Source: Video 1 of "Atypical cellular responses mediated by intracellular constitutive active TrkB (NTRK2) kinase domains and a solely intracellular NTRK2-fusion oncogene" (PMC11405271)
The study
The authors overexpress the receptor tyrosine kinase TrkB (NTRK2), mutants of it, and a cancer-related NTRK2 fusion protein in cultured cell lines, and examine signalling, cell shape, the actin cytoskeleton, migration and gene expression.

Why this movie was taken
It is the live-imaging look at actin in cells expressing wild-type TrkB (label "TrkB-wt"). Living HEK293 cells were co-transfected with TrkB-wt and GFP-actin plasmids and imaged from about 24 h later on a confocal microscope, in culture medium with serum; no added neurotrophin is mentioned. Single grey channel: GFP-actin; TrkB itself is not visible. Brightness may differ between cells because expression is transient. One panel, an overview field; Video 2 is a detail view of the same condition, and Videos 3 and 4 show cells expressing TrkB-YFF, mutated at two tyrosines in the kinase domain. The printed clock runs from 0.00 to 291.56 s over 75 frames (about 3.9 s apart if evenly spaced). Scale bar 25 µm.

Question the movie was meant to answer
What do the shape and the actin of cells expressing wild-type TrkB look like over about five minutes, and how much do they change?

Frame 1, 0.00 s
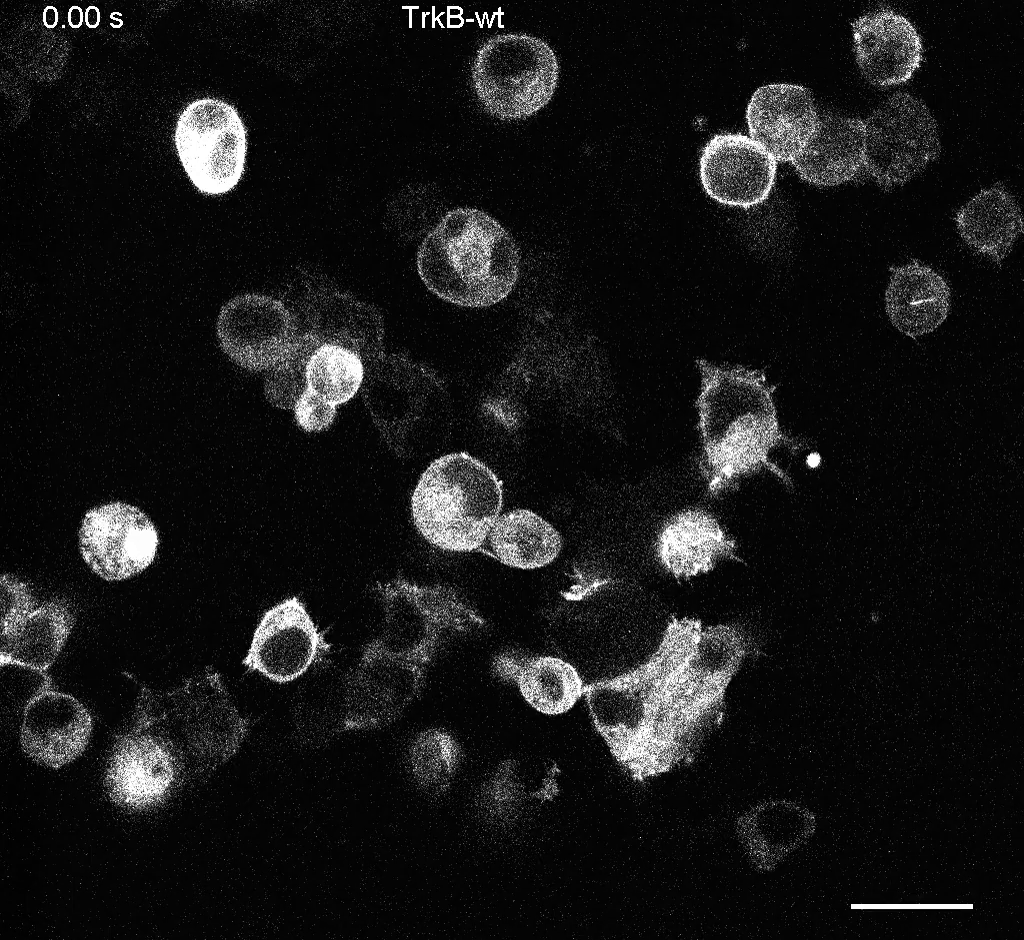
These are HEK293 cells making extra TrkB, a receptor tyrosine kinase normally switched on when neurotrophin (BDNF or NT-4) pairs receptors so that they phosphorylate each other. In other work, crowding from overexpression can activate TrkB without ligand, and Trk signalling reaches actin through PI3K, PLCγ and Rho-family GTPases. GFP-actin reports both filaments and diffuse monomer, so thin bright structures are the better guide to filaments, and brightness between cells partly reflects plasmid dose. The experiment asks what form these cells hold and whether their actin remodels within five minutes.

At the start, many cells are rounded, roughly 15–20 µm across, with actin concentrated in a thin cortical rim around a darker interior region, probably the nucleus. HEK293 cells are usually flatter and angular when well attached, so this suggests weak spreading or high cortical tension. A minority remain spread: one broad cell group carries fibrous actin, and several cells, including the compact angular one in the close-up, extend short spikes resembling filopodia or retraction fibres.

TrkB activity probably contributes to the rounding, but transfection stress, poor adhesion or mitosis could too. Receptor level is unseen, there is no control here, and one frame cannot show dynamics.

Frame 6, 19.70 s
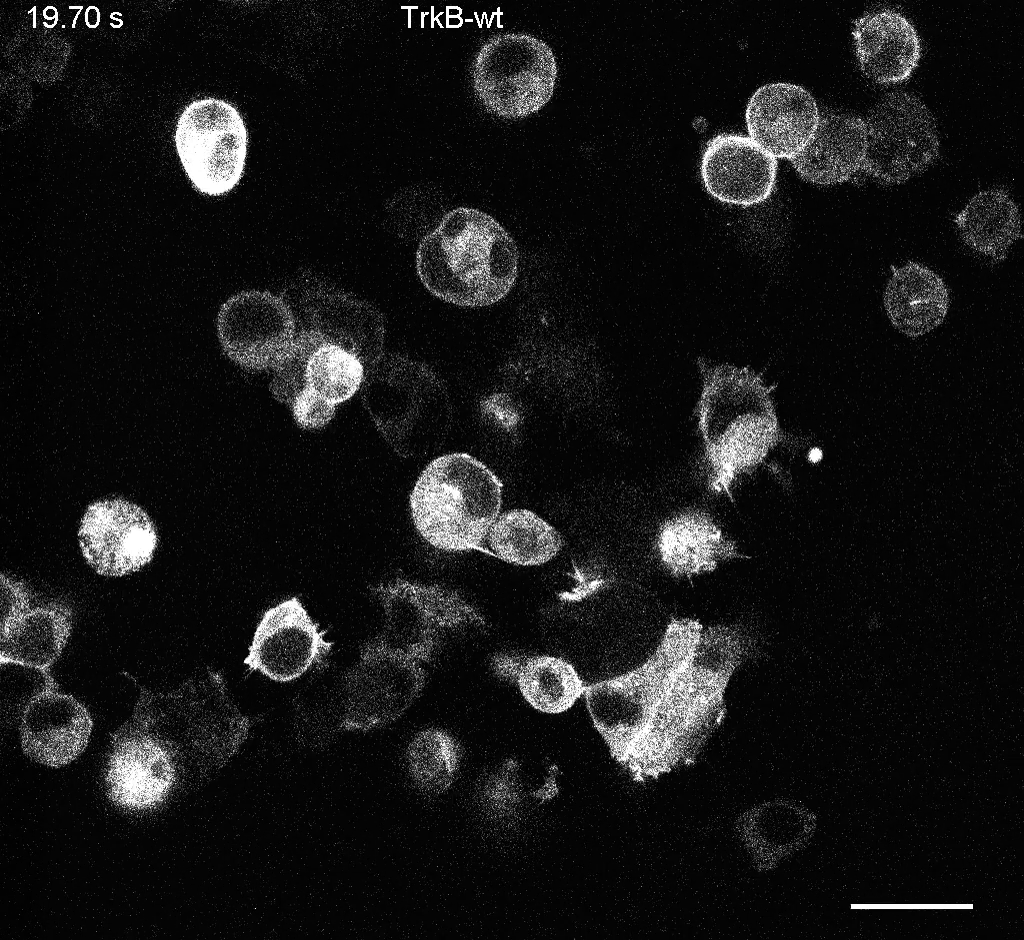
Over these 20 s the cells hold their overall form while actin changes mainly in the thin protrusions at their edges. The rounded cells keep their outlines and smooth cortical rims, with no clear blebbing, spreading or collapse, so the roundness is a held state on this timescale. A cortex can keep its shape while its filaments turn over within seconds to minutes, so a steady rim does not mean static actin.

The small spiky actin tuft above the broad fibrous group rearranges its projections stepwise, and the spikes on the bright round cell beside it and on the compact angular cell also shift. Local polymerisation, retraction or simple swinging of filopodia could do this. The fibrous group barely changes, as expected of bundles under tension.

Some faint cells gain sharper rims as side processes on the upper spread cell fade, suggesting a slight focus shift, so single spikes that fade need not have retracted.

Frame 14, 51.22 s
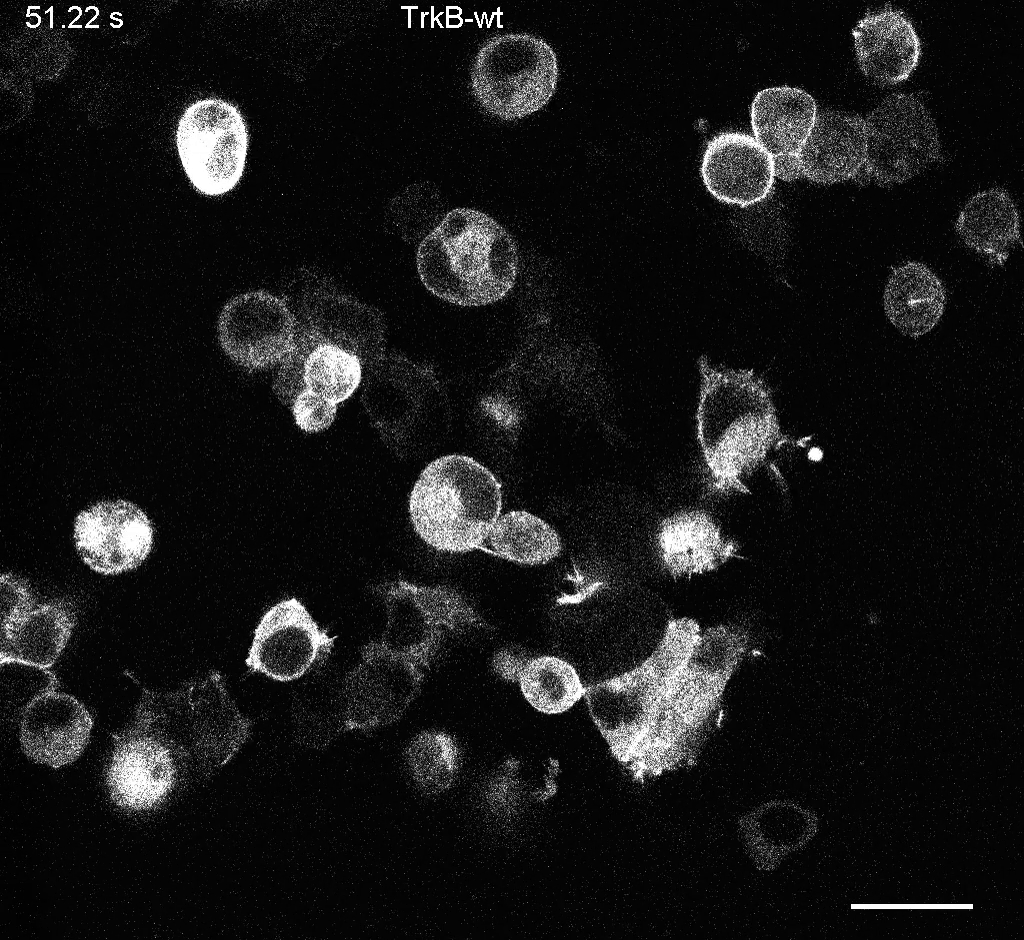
One rounded cell in the upper cluster begins to bleb, so the cortex can give way within seconds. Its outline first narrows toward its neighbours over about 20 s; at 43 s a smooth, dim lobe appears at that end and swells to about 5 µm across by 51 s. The old cortical rim still crosses the base of the lobe, while the lobe has little actin edge of its own. This is what is expected when cortical tension and internal pressure push membrane off the cortex; in other cells such expansion lasts 10–30 s before a new cortex forms [PMC4632591]. Its rim-bright neighbour keeps the same sectioned size, which argues against a focus change.

Other bodies hold. The compact angular cell regroups its flank spikes into a tighter point, and the spiky actin tuft keeps rearranging, by polymerisation, retraction or bundling. The isolated, brightly labelled round cell shifts under a micrometre as its interior actin becomes two-sided, probably by rocking on weak attachments.

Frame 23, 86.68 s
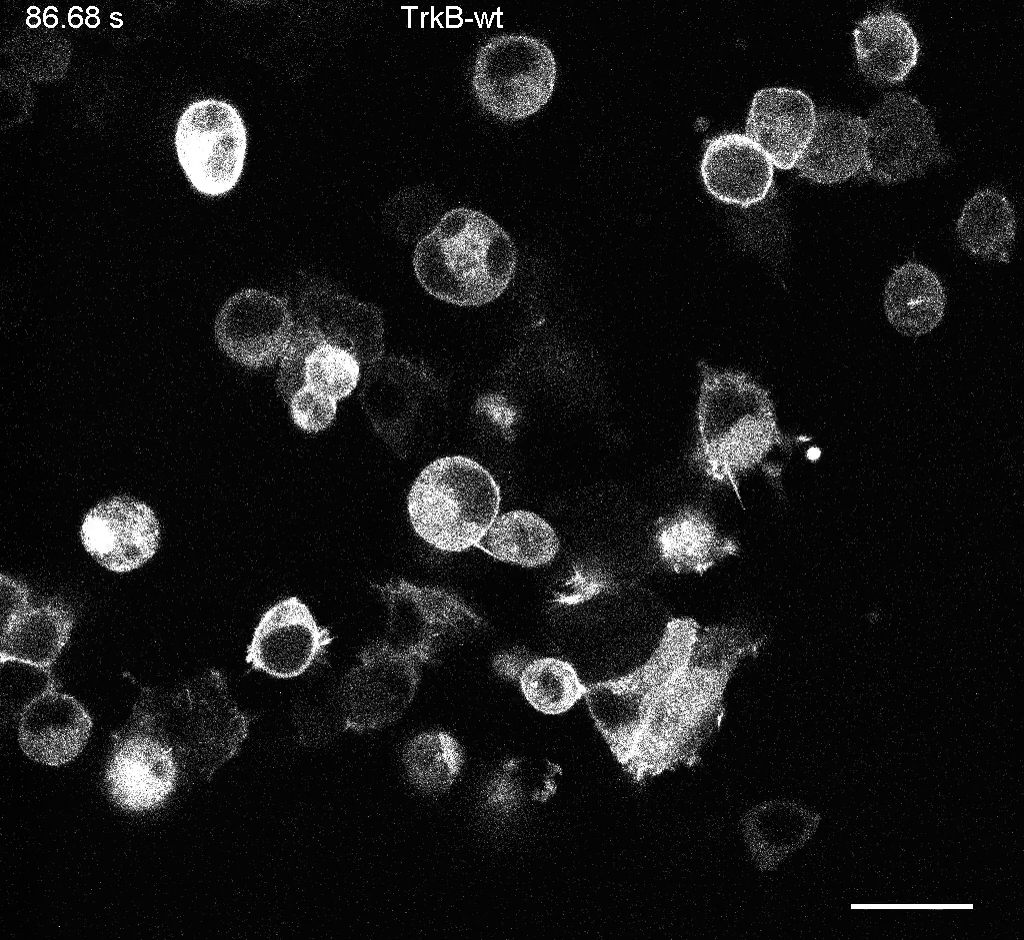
The blebbing cell in the upper cluster completes most of one bleb cycle. Its lobe stops growing by about 60 s and stays near 5 µm; the old cortical rim across its base fades, an actin rim surrounds the lobe by about 75–83 s, and the lobe is then largely drawn back by 87 s. A new cortex assembling under the membrane and contracting would do this, as described for blebs elsewhere [PMC4632591], although myosin is not labelled.

Other cells remodel at their edges. The upper spread cell grows one prominent, straight lower spike about 7 µm long, as expected of a filopodium polymerising at its tip, though a retraction fibre swinging into focus could look alike. The actin tuft opens into a finer fan, and the compact angular cell's spikes splay again.

The isolated, brightly labelled round cell moves its brightest actin from one side to the other, but a dark inclusion near its lower edge stays on that edge. It is probably rocking on a weak attachment rather than spinning in the plane; internal flow could contribute.

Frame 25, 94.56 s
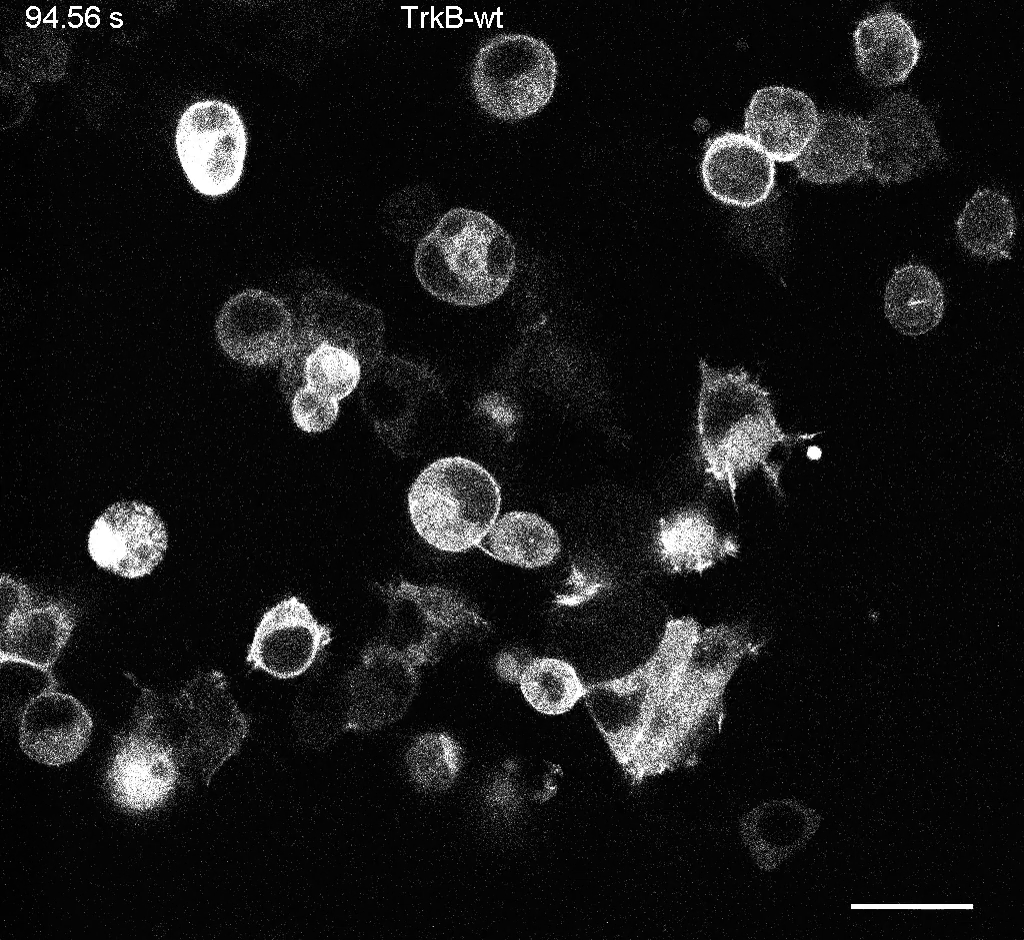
The blebbing cell in the upper cluster finishes drawing in its lobe within these 8 s and rounds up, its free flank moving outward by about half a micrometre. Its earlier taper was therefore part of a bleb cycle, and the rounding probably follows as cytoplasm returns to the body and tension evens out.

The isolated, brightly labelled round cell shifts almost 2 µm in two similar steps while nearby cells stay nearly in place. Its actin-rich patch lies on the side away from the movement, and no protrusion leads it, so rolling or rocking on a loose attachment in moving fluid explains this better than active migration.

The upper spread cell appears to gain a long side process, but its far end was already visible, so the linking stretch probably came into the optical section or filled with actin rather than growing. The compact angular cell's flank spikes shorten toward its edge, by retraction or by leaving the plane.

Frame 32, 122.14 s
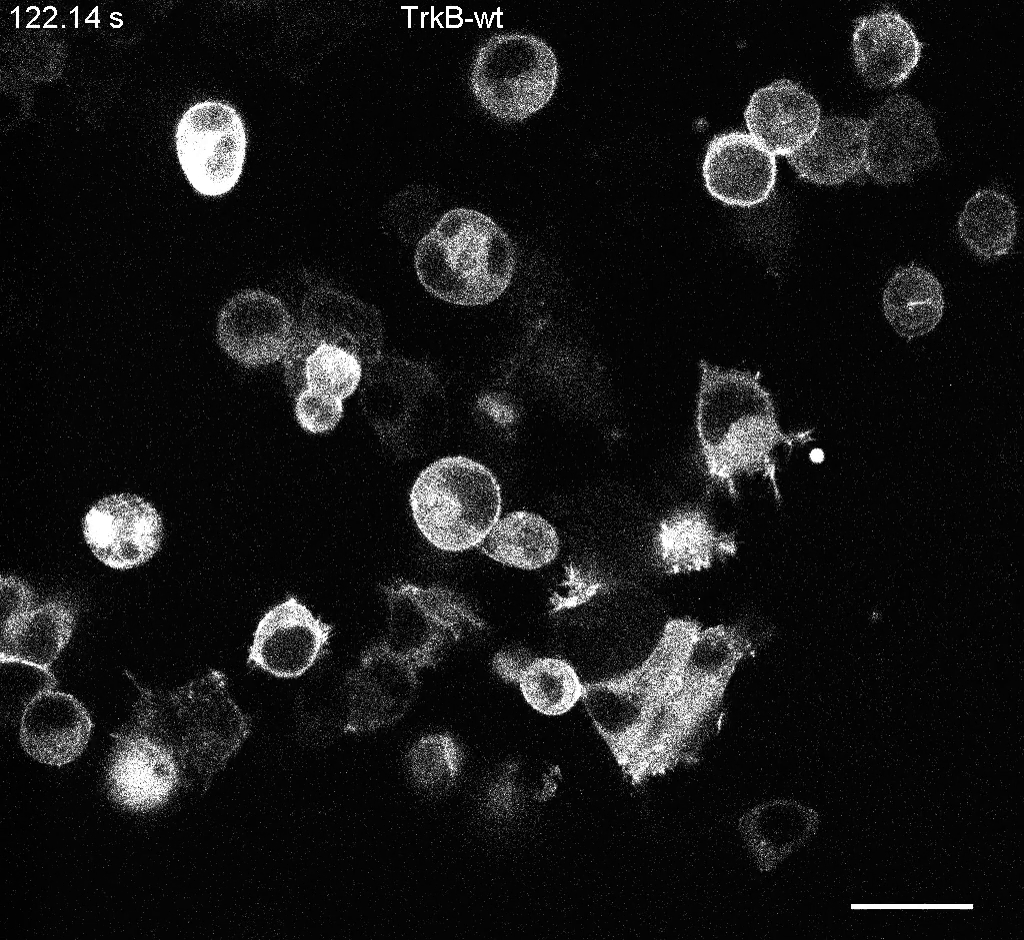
The blebbing cell in the upper cluster now yields at a different place. Its free flank stays broad, and over about 20 s its outer pole, opposite the retracted bleb, rises by about 1.5 µm as a low cap whose dim edge lies above a fainter inner actin line. The weak part of the cortex has apparently moved to the other pole, probably because pressure pushes out wherever the cortex is thinnest; most other rounded cells keep their outlines.

The isolated, brightly labelled round cell moves about 2 µm largely back toward where it came from, and its actin becomes two-sided again. Reversal fits rocking about a weak anchor, not migration.

Edge actin keeps remodelling. The actin tuft spreads into several prongs. Of the upper spread cell's two lower spikes, one shortens late while the other condenses into a thin, straight spike, consistent with retraction and bundling. One rounded cell above and to the side of the spread cell holds a straight, actin-rich bar about 5.5 µm long, which could be a filament bundle or a membrane fold.

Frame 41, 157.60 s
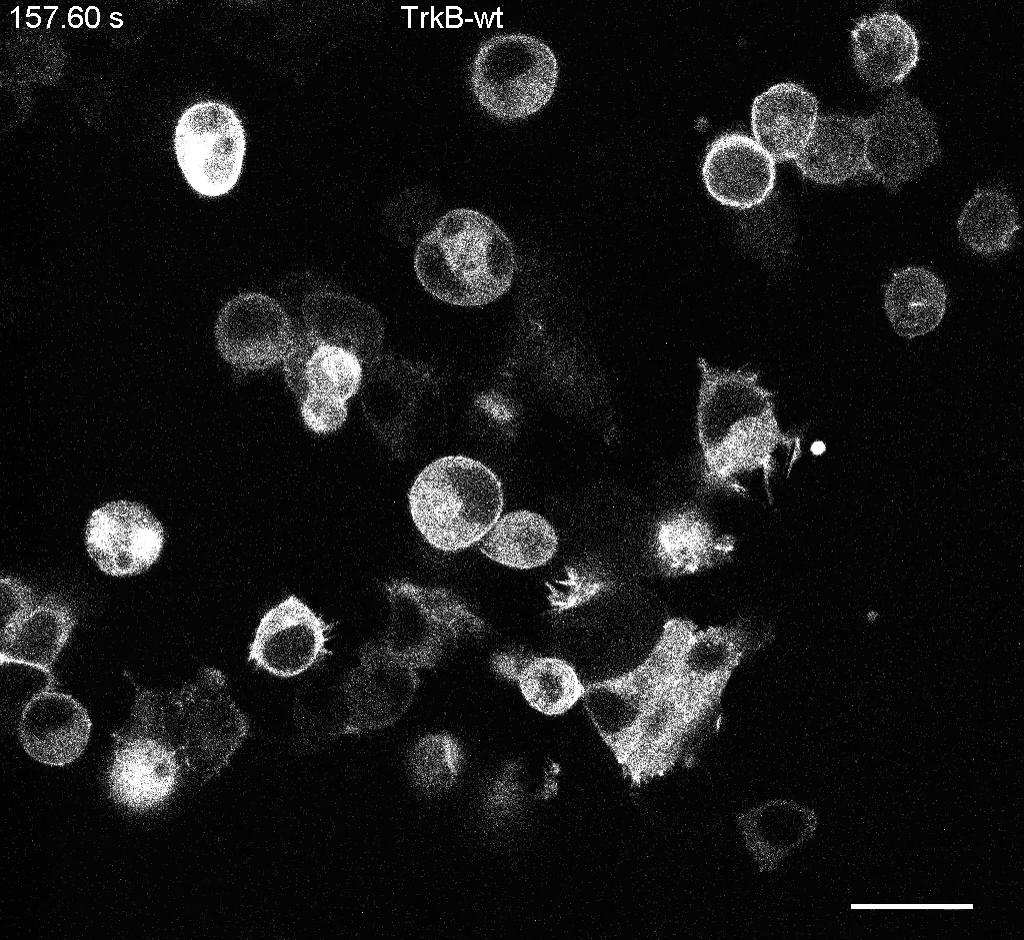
The blebbing cell in the upper cluster takes back its outer cap. The cap stays raised until about 142 s, then sinks by nearly a micrometre, while the free flank moves inward about 1.4 µm and the body tapers again toward its neighbours. A recovering cortex at the outer pole and rising tension along the flank could do this; the rim-bright neighbour's size changes by only a few per cent, so a focus shift does not explain it.

The upper spread cell reorganises its side process: it points outward until about 142 s, then folds sharply down as the nearby bright particle touches its end at 146 s. Contact or fluid motion may have bent it, and retained filaments keep it straight afterward. One lower spike stays long. The compact angular cell's flank spikes separate and lengthen by about a micrometre, so their earlier shortening was reversible, and the tuft forms more parallel prongs.

The isolated, brightly labelled round cell reverses again by about 1.5 µm. In the small paired cells, the lower partner shifts about a micrometre and overlaps the upper one more.

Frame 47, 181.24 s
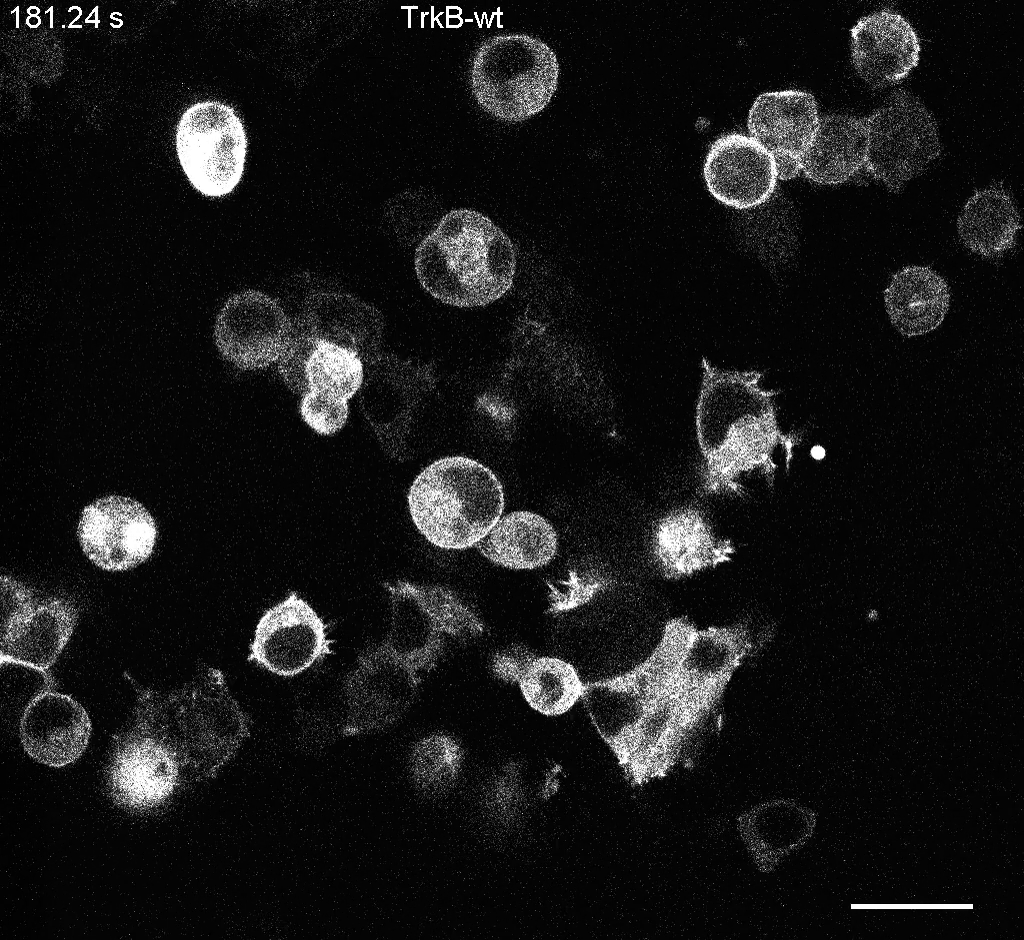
The cell in the upper cluster makes a second bleb at the same end as before. After narrowing there, it pushes out a dim lobe from about 169 s, which reaches roughly 5 µm by 181 s, about 126 s after the first one began. As it grows, the opposite outer pole sinks by about 1.5 µm and becomes flat with a strong actin rim. Contraction at that pole probably drives cytoplasm into a weaker cortex at the other; repeated failure at one place suggests a persistently weak site, perhaps beside the cell contacts. Its rim-bright neighbour stays nearly unchanged, so this is shape change rather than sectioning.

The upper spread cell keeps a long lower spike until the last few seconds, then shows it shorter, while new short spikes stand along its upper flank; retraction, growth and tilting are all possible. The compact angular cell only slightly rearranges its flank spikes.

The isolated, brightly labelled round cell moves back by nearly 2 µm and is again within 2 µm of its starting place, as expected of a tethered cell.

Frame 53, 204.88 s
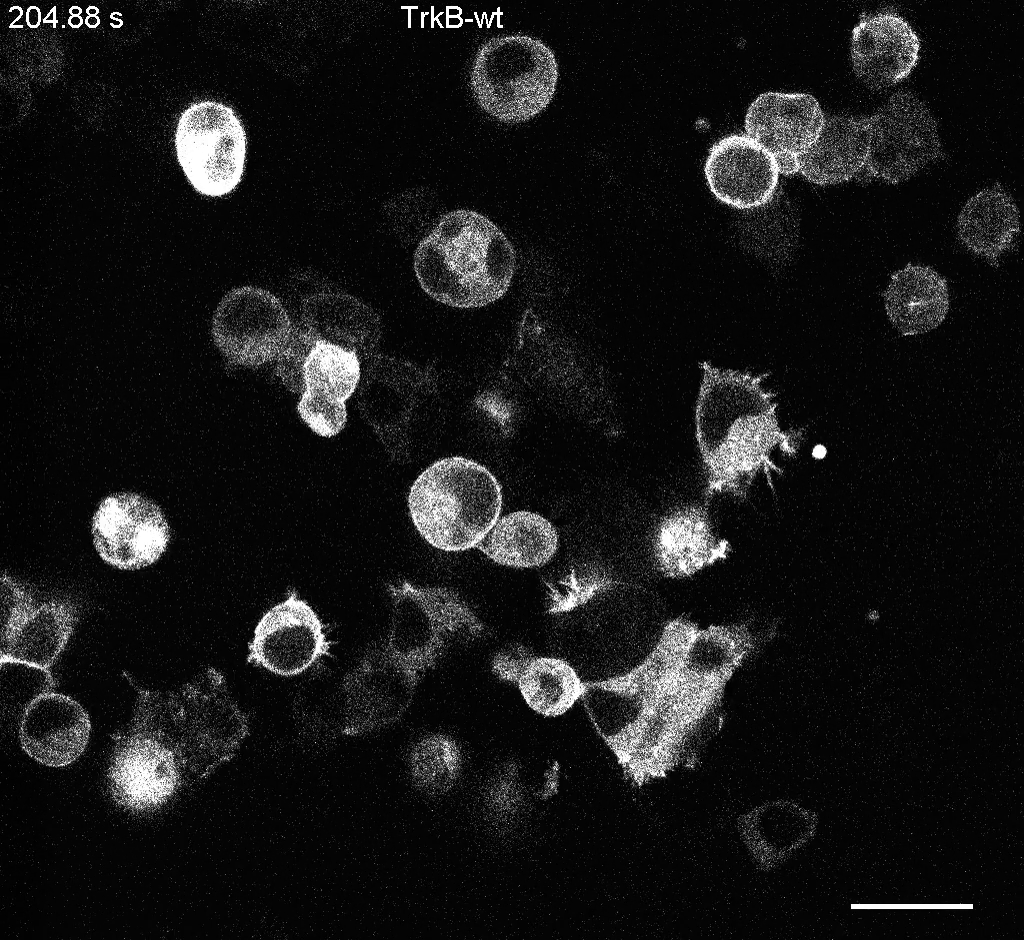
The second bleb in the upper cluster is held rather than growing. It stays near 5 µm for about 20 s and gains a visible actin rim, while the cell body broadens on its free flank and its outer pole remains flat to slightly dished under a strong actin band. A new cortex forming in the lobe can stop further swelling, and the flattened pole probably carries the higher tension, although neither tension nor myosin is measured.

The isolated, brightly labelled round cell moves about 2.6 µm, mostly in the second half of the interval, and its two-sided actin pattern tilts, so it is probably rolling slightly on a weak attachment.

Edge actin keeps remodelling. The compact angular cell's pointed end rounds into a dome with a narrow spike at its apex, as if local cortical tension pulled the edge back around a persisting bundle. The upper spread cell ends with its side and lower spikes fanned out and the folded process closer to its edge, consistent with filopodial regrowth or swinging. The actin tuft stays pronged.

